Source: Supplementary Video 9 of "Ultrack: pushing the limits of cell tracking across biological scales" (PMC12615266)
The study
The authors present software that segments cells and links them over time in 2D and 3D recordings, and test it on cultured cells and on fly, worm, beetle and zebrafish embryos and organs.

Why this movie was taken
It is the test on a small 3D organ, the zebrafish neuromast (a sensory organ with hair, support and mantle cells). Nuclei marker she:H2B-EGFP labels neuromast cells only; membrane marker cldnb:lyn-mScarlet labels the neuromast, surrounding skin cells and ionocytes. Only cells with both markers were to be segmented. Spinning-disk confocal, 73 planes, one volume every 5 min, 500 volumes (about 42 h). After a title card: lower left, maximum-intensity projections (y-z and x-y) of the fluorescence, apparently blue/cyan for nuclei and magenta for membranes (colours not stated); right, large 3D rendering of the segmented cells in different colours (colour code not stated); top right, a panel labelled cell lineage. Scale bar 5 µm. No clock is seen in the frames checked, and playback timing is not stated.

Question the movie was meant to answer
What do the individual cells of the neuromast do over the recording, and how consistently can each be followed?

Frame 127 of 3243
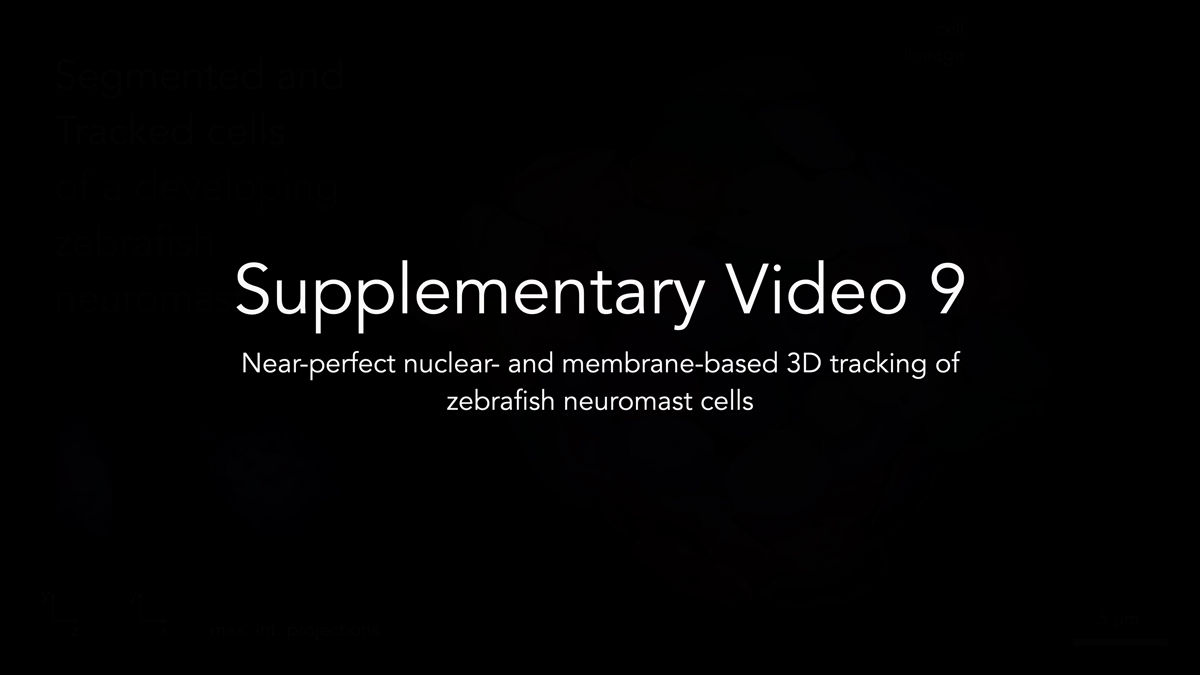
The neuromast is a small lateral-line organ set in the zebrafish skin that senses water movement. At its centre, hair cells carry apical bundles that water deflects, opening mechanotransduction channels and driving transmitter release onto sensory nerve endings. Support cells surround and underlie them, and mantle cells form the outer ring. From other work, hair cells are replaced throughout life: certain support cells become progenitors that divide once, usually into two hair cells, while other support-cell divisions, mostly nearer the poles, replenish the support pool. Mantle cells rarely divide in an undamaged organ.

Here H2B-EGFP marks chromatin in neuromast cells only, so it can report nuclear position, mitotic condensation and death. Lyn-mScarlet outlines membranes, but also in skin cells and ionocytes, so only cells with both markers count as neuromast. About 42 hours at 5-minute intervals should be long enough to catch divisions, which last well under an hour, and to follow daughters afterwards, showing who divides, moves or is lost.

The organ's state cannot yet be read: the title card still covers it, and only a ghost of packed, rounded cell outlines is fading in, too faint to count cells or assign types.

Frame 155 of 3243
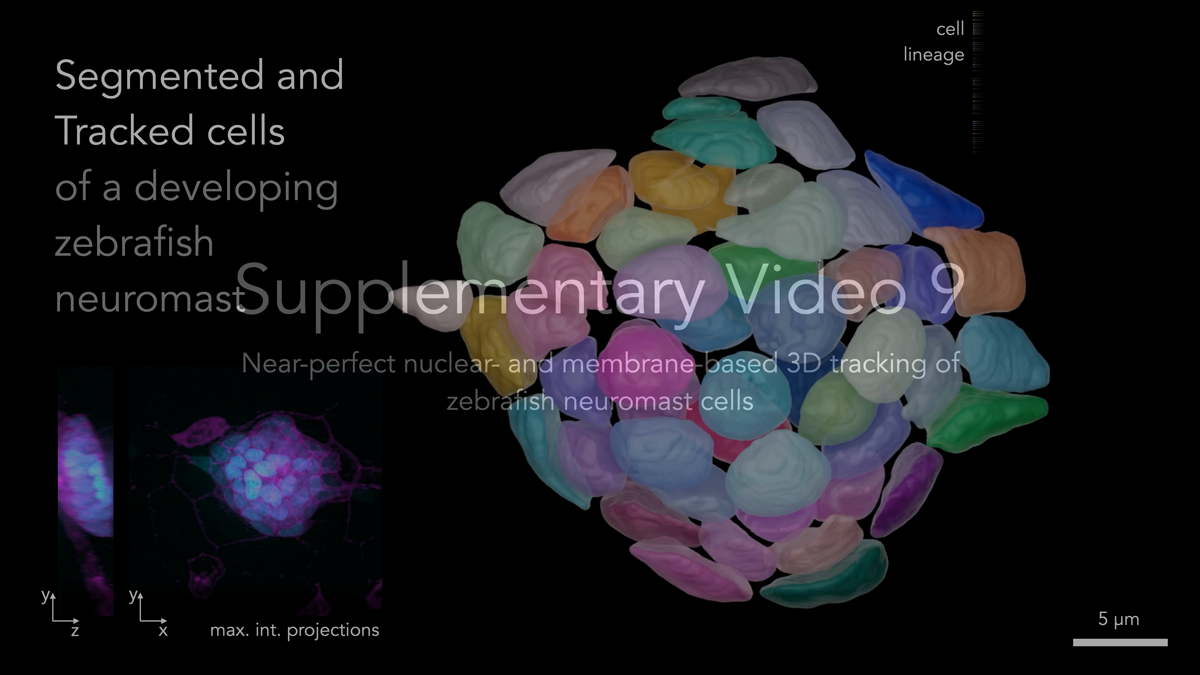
The neuromast now shows its concentric architecture, but no cell moves, divides or dies over this interval; the organ is only fading into view in one state. Roughly 50 segmented cells are visible. Rounded ones crowd the centre and flattened, tapering ones lie edge-on around the rim. That arrangement fits hair cells and support cells inside a ring of mantle cells, whose curved shape probably comes from wrapping the organ's edge. Shape and position alone cannot fix identity, since no hair-cell marker is used.

In the projections, H2B-EGFP is confined to the compact organ, while lyn-mScarlet also traces a thin polygonal mesh of surrounding skin cells and a brighter cell at the organ's edge, perhaps an ionocyte. Both lack clear nuclear signal, so the two-marker rule should exclude them. The dark gaps between segmented cells probably reflect tight segmentation, since cells in this epithelium are in contact.

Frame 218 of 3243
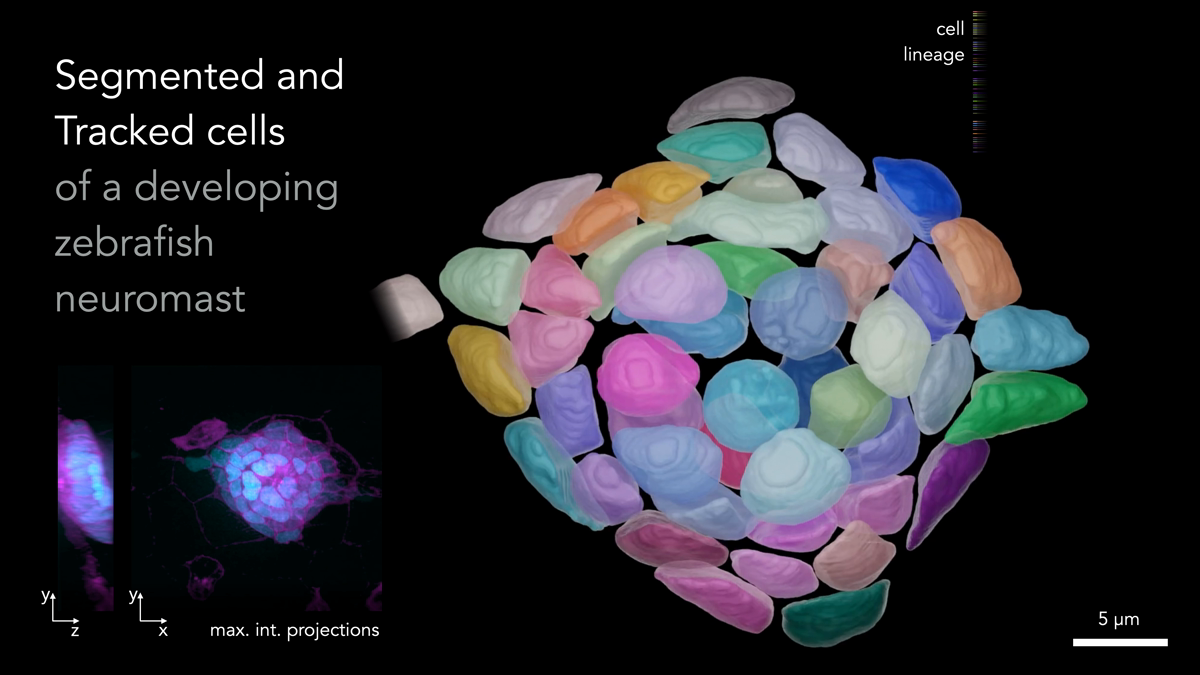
The neuromast holds its architecture while its cells jostle: as the recording starts to play, rounded central cells and flattened rim cells keep nearly all their neighbours and mainly change outline, as expected of an epithelium whose junctions hold cells together while they press on each other. Some rim cells shift outward by a fraction of a cell width. The lineage tracks are still very short, so little time has passed.

Two pink cells on one flank, at first pressed together like a single bilobed body, now stand apart. They may be sisters of a recent support-cell division, but they could also be neighbours given similar colours. No condensed chromosomes can be made out in the projection, so I would not call this a division.

Beside them, the outermost cell moves further from the ring, and its far side is now cut off by the edge of the rendered region. It carries both markers, so it is perhaps a mantle cell or an interneuromast cell, the type that links neighbouring neuromasts.

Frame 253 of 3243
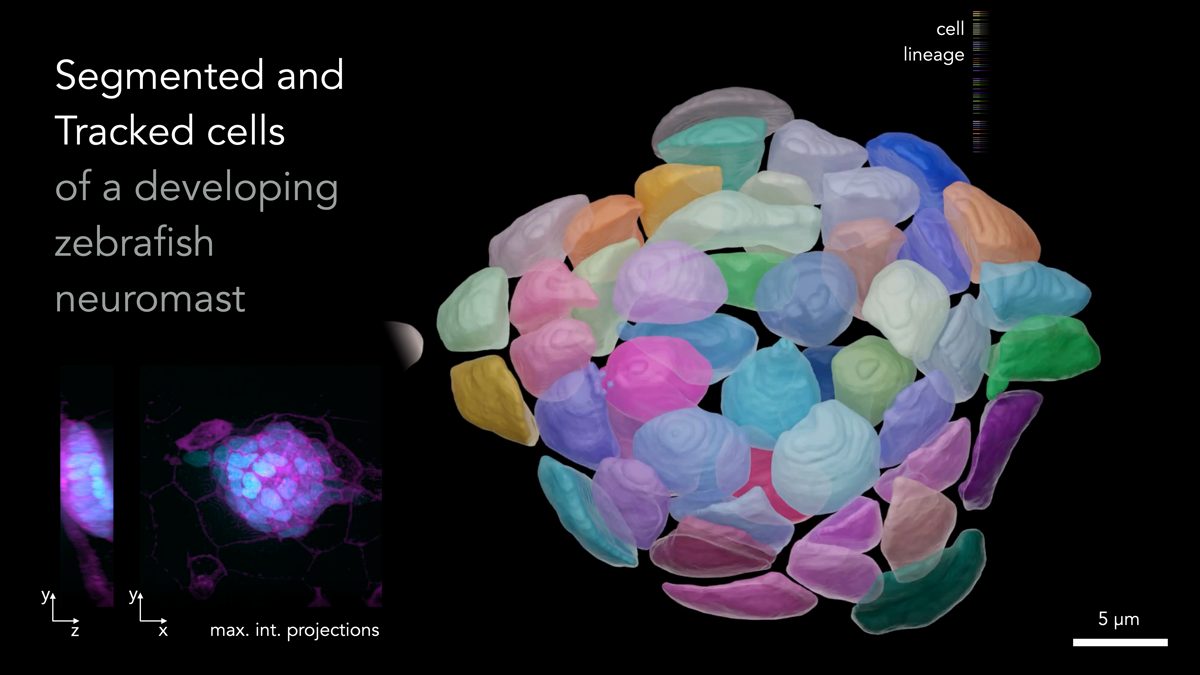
The neuromast's cells stay in their places relative to one another while the group turns slightly. Rim cells shift in a consistent direction around the centre, by up to about half a cell length, and the inner cells follow more weakly without trading neighbours. Junctions probably transmit such movement through the epithelium, but a turning viewpoint could produce it too. The skin mesh in the projections shows no clear rotation, so I would not yet call this active rotation.

On top of that drift, individual cells remodel: one rim cell shortens and thickens, and a central rounded cell acquires a small peak that persists. The peak might be a narrowing apical end, as hair cells have, though segmentation could also create it.

The outlying cell is now mostly beyond the rendered region, but its dim nuclear signal remains in the projection, so it has not died. The pink pair stay adjacent, which fits sisters or simple neighbours. No division or death is evident.

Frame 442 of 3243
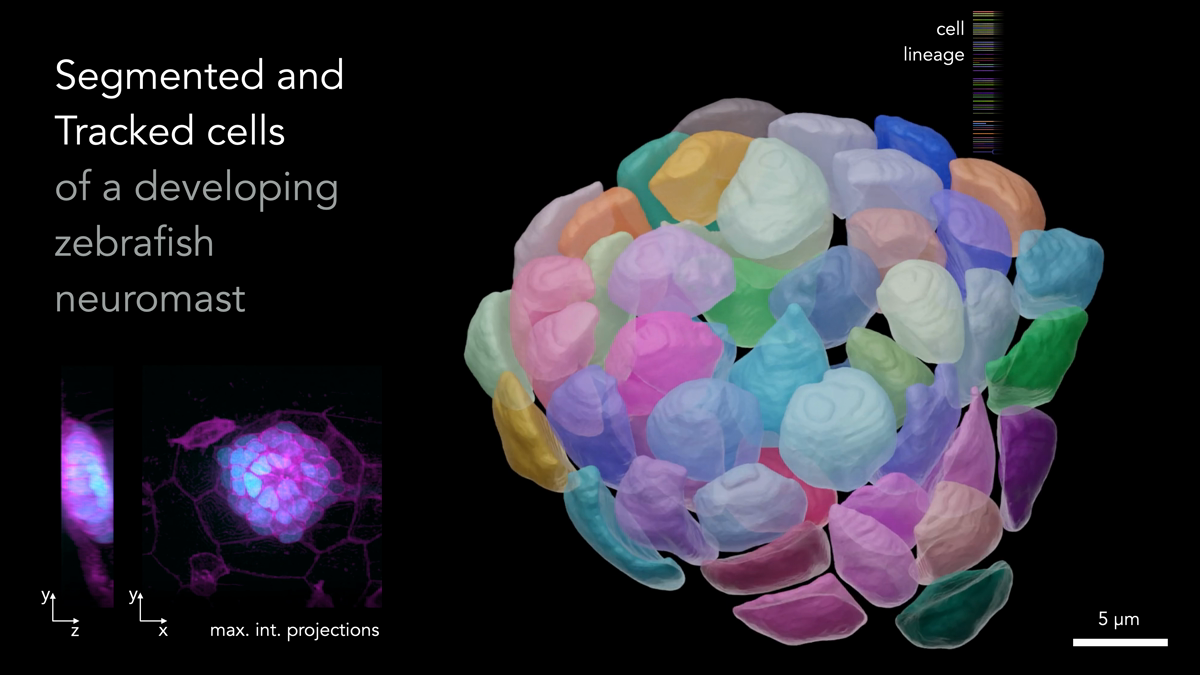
The neuromast loses the outlying cell to what looks like apoptosis. Its nucleus is still whole early on, then contracts, breaks into bright-rimmed spheres and, within about 20 minutes, condenses into a few small, very bright H2B-EGFP bodies that fade over the next half hour or so. Compaction, fragmentation and fading in place fit programmed death much better than departure from the imaged field. The fragments lie over a neighbouring skin cell, which perhaps takes them up, though no uptake marker shows that. Its track ends at about the same time. The cell was perhaps a mantle or interneuromast cell.

Elsewhere the border reaches outward and pulls back while the core stays put, and the organ ends more compact. A rim cell on one flank stretches away and then draws in flush with the ring; on the opposite side two neighbours elongate outward and shorten again. These are probably protrusions, though unstable segmentation of thin edges could add to them.

Near the pole, one flattened cell swells into a large, rounded body by the end, perhaps rounding up for mitosis, but no daughters are visible yet. Central cells keep their neighbours and show no consistent turning, weakening the rotation idea.

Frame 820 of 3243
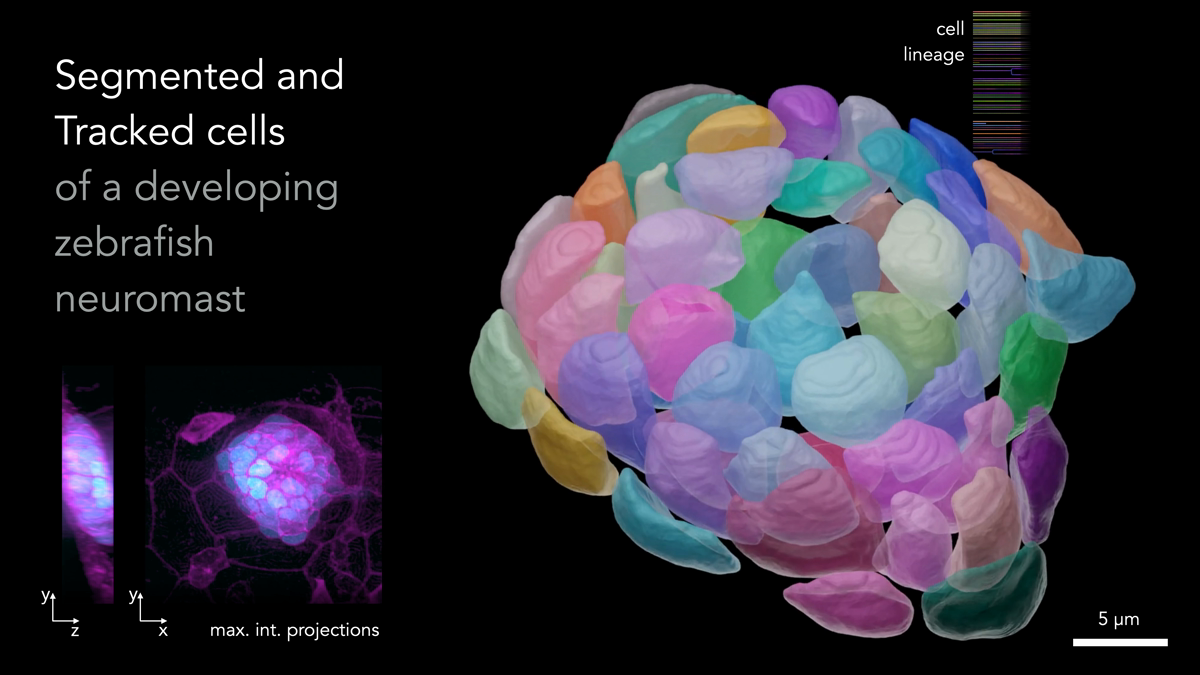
Near the pole, the swollen cell I could not read earlier has divided. Where it lay, two smaller tracked cells appear side by side, which supports mitotic rounding over a segmentation change. About three and a half hours later a neighbouring cell swells, overlies the others and is replaced by two tracked bodies, a second division. The lineage panel now contains exactly two forks, and their timing matches these two events. Condensed chromosomes are not clearly resolved in the H2B-EGFP projection, perhaps because these nuclei are dim and overlapped.

The mothers are probably support cells: from other work, hair cells do not divide, and support-cell divisions nearer the poles mostly renew the support pool. Whether these daughters become hair cells cannot be told yet.

The core again holds its neighbours, and the peaked central cell keeps its tip. A rim cell on one flank extends, retracts and extends again, while the organ loses its rounded outline and tapers toward the end opposite the dividing cells. That taper also appears in the projection, so it is probably cell rearrangement or a change in orientation rather than segmentation alone.

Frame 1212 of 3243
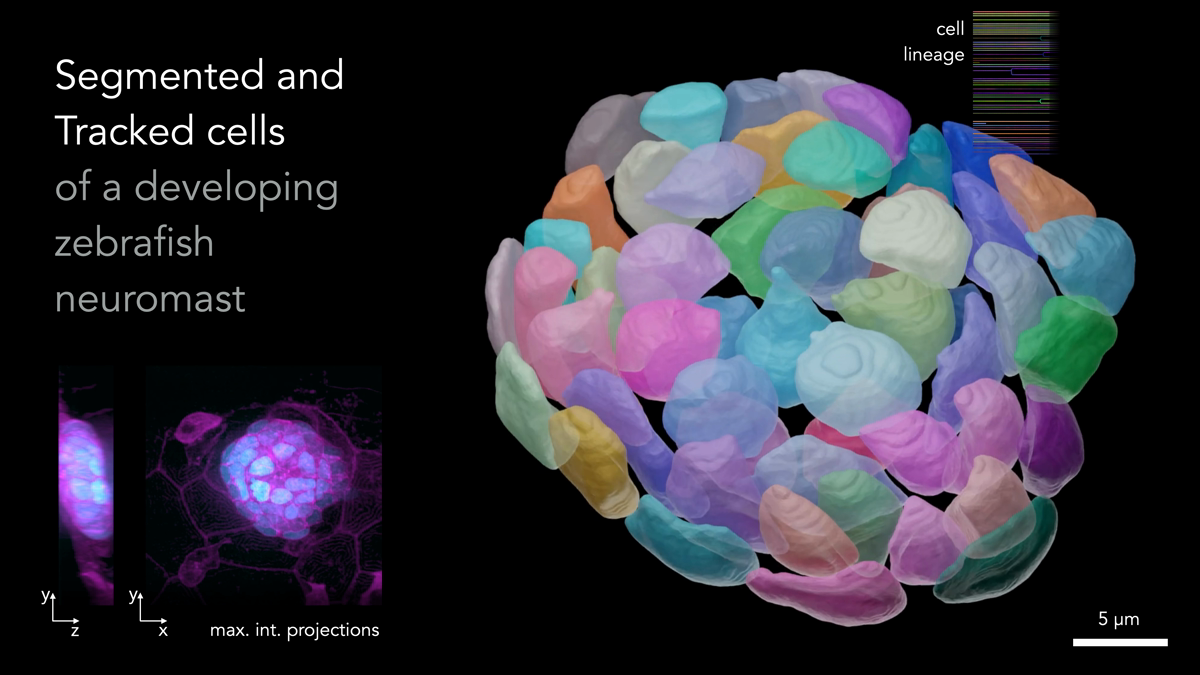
The neuromast goes through a tight burst of three divisions within about 35 minutes. Toward the formerly tapered end, a cell lying partly beneath its neighbours swells into the largest body in the organ, overlies them, and is replaced by two tracked cells side by side. Within about one volume, a cell of the pink flank group that has also swollen and risen over its neighbours is replaced by two. About half an hour later, at the opposite end, a broad rim-side cell rounds up and gives way to two more. The lineage adds exactly three forks at these times. On the flank, H2B-EGFP turns from a smooth nucleus into clumped chromatin and then two separate masses, so that one is mitosis rather than segmentation. The swelling and rise fit other work, in which support-cell nuclei move apically and the cell rounds before dividing.

All three mothers are probably support cells. Their position outside the core hints at support-pool renewal, but a hair-cell fate cannot be excluded. Such close timing could be chance or a shared cue.

Central cells hold their places without dividing. The taper disappears and the organ rounds up, in the projection too, so that shape was reversible, probably through rearrangement of rim cells or a change in orientation.

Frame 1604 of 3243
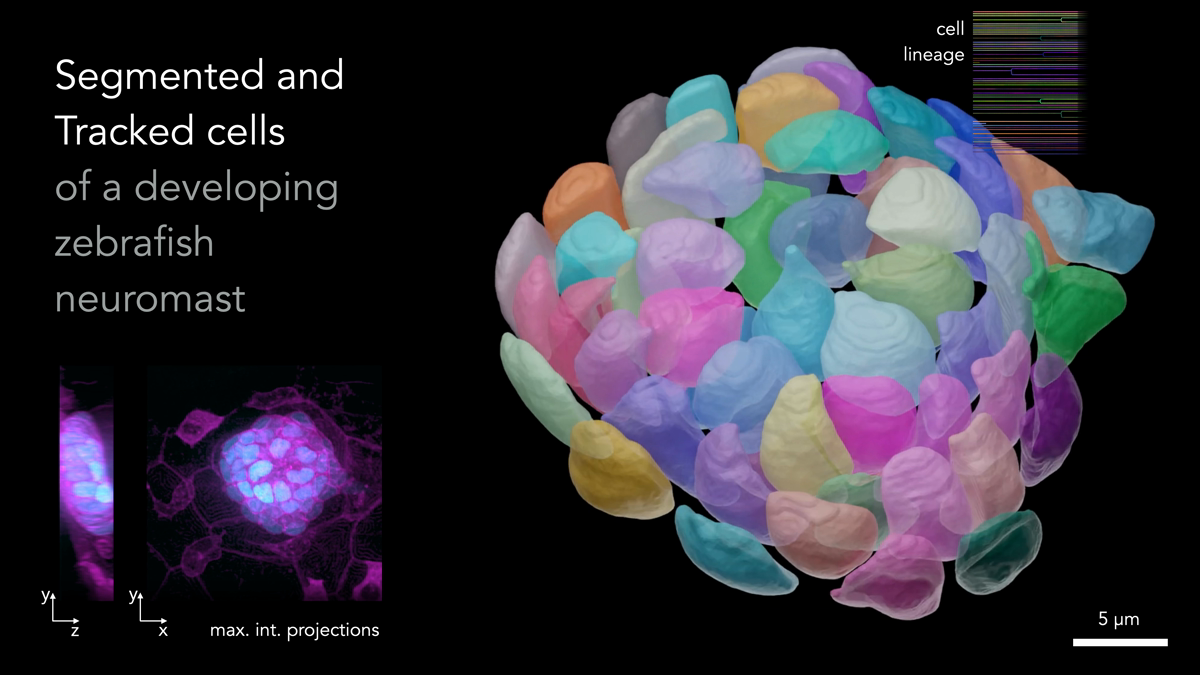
The neuromast adds two more divisions just outside its core, both completed in the same 5-minute volume. On one flank, a cell of the pink group swells and comes to overlie its neighbours, then is replaced by two tracked cells side by side. Toward the end that divided recently, a broad cell rounds up next to the core and gives way to two adjacent new cells. Two lineage forks start together at that moment. In the projection, H2B-EGFP breaks into coarse clumps at both sites just before or as the daughters appear, as expected of condensed mitotic chromatin.

The flank daughters start broad and overlying, then narrow and settle among their neighbours, probably as they re-elongate and their nuclei sink from the apical surface. These mothers were probably support cells. The second pair abuts the core, so a hair-cell fate is possible, but no marker here tests it.

Central cells, including the peaked one, still hold their places. Two rim cells on the opposite flank bulge outward, while mantle-like cells at the dividing end shorten and separate, perhaps accommodating new cells, though similar rim changes occurred without divisions.

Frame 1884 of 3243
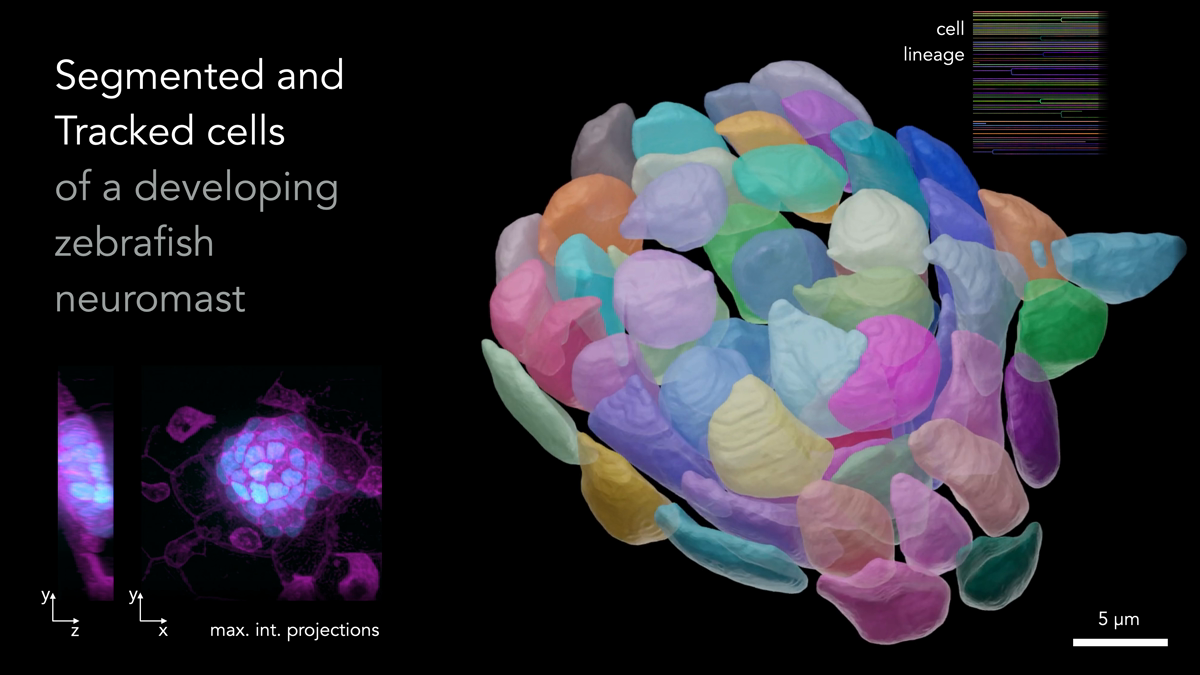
The neuromast's core, steady until now, reorganises, and tracking of its cells becomes uncertain. The bright pink cell on one side of the core disappears from the segmentation, and about 40 minutes later the peaked cell does too; two lineage tracks stop at this spacing, with no daughters. The H2B-EGFP projection does not show matching deaths. It is almost unchanged across the first loss, and the ring of bright central nuclei can be followed through both, without condensation or fragmentation. Meanwhile two neighbouring bodies slide into the places of the cells beside them. Identities may therefore have been lost or shifted from one nucleus to the next, though death, extrusion or sinking of a dimmer cell cannot be excluded.

Something real does happen beside the centre: a space without bright nuclei opens, the nuclei around it bend and stretch, and it largely closes within about an hour. Lyn-mScarlet outlines rounded compartments inside it, so it is not simply empty. In other work, pairs of skin-derived ionocytes invade neuromasts (PMC11528218); an H2B-EGFP-negative pair entering here would look like this, but I see no approach and no ionocyte marker is present.

On the flank, one cell swells and rounds, and an outer rim cell stretches farther from the ring. A small membrane-marked cell without clear nuclear signal now lies by the border, perhaps a skin cell or ionocyte.

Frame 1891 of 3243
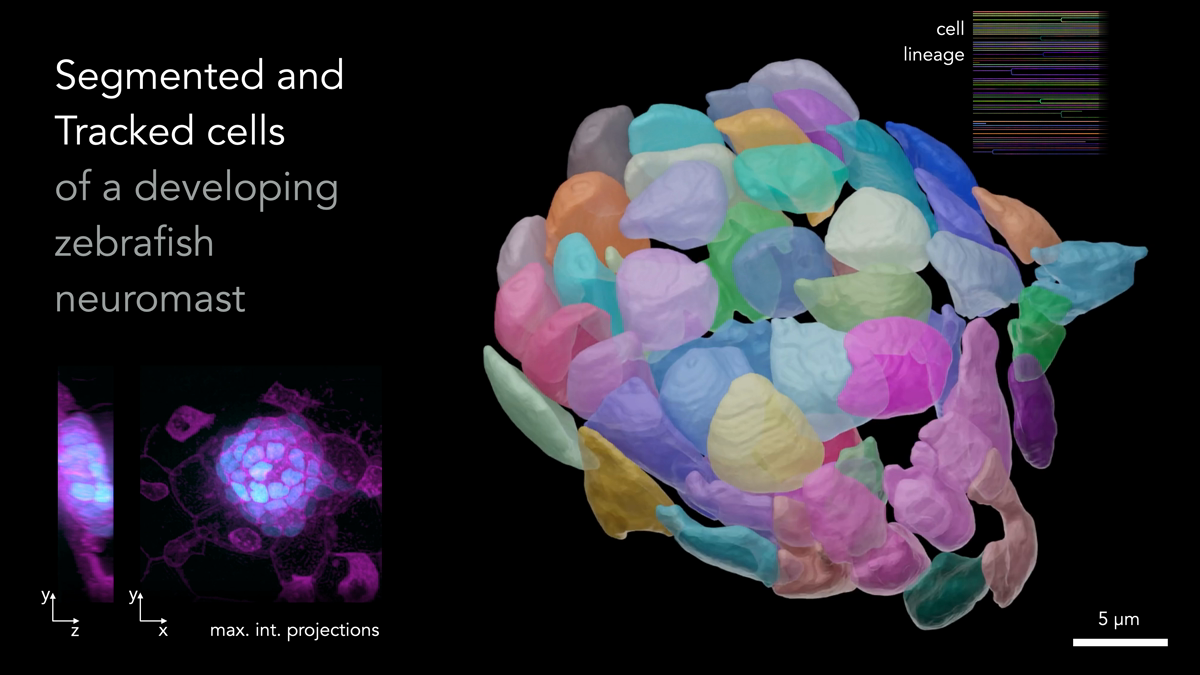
The neuromast's core is unchanged, but one flank of its rim changes shape abruptly, and I doubt that this is mainly cell behaviour. Within a few frames, probably only a volume or two, one rim cell goes from a plump oval to a thin hook, its neighbours become lobed and overlap, and a gap opens between them and the core. The nearby outer cell that had been stretching away draws back toward the ring, and the cell beside it shrinks.

Real protrusion and retraction could contribute, since rim cells did this earlier. But so many neighbours deforming at once, while the organ outline and skin mesh in the projections barely change, fits boundaries being redrawn where thin, overlapping cells are hard to separate. A brief movement of the fish during the stack is another possibility.

Lobed bodies on this flank could suggest cells splitting, but no clear daughter pair or new lineage fork supports a division. The gap is therefore not evidence of cell death.

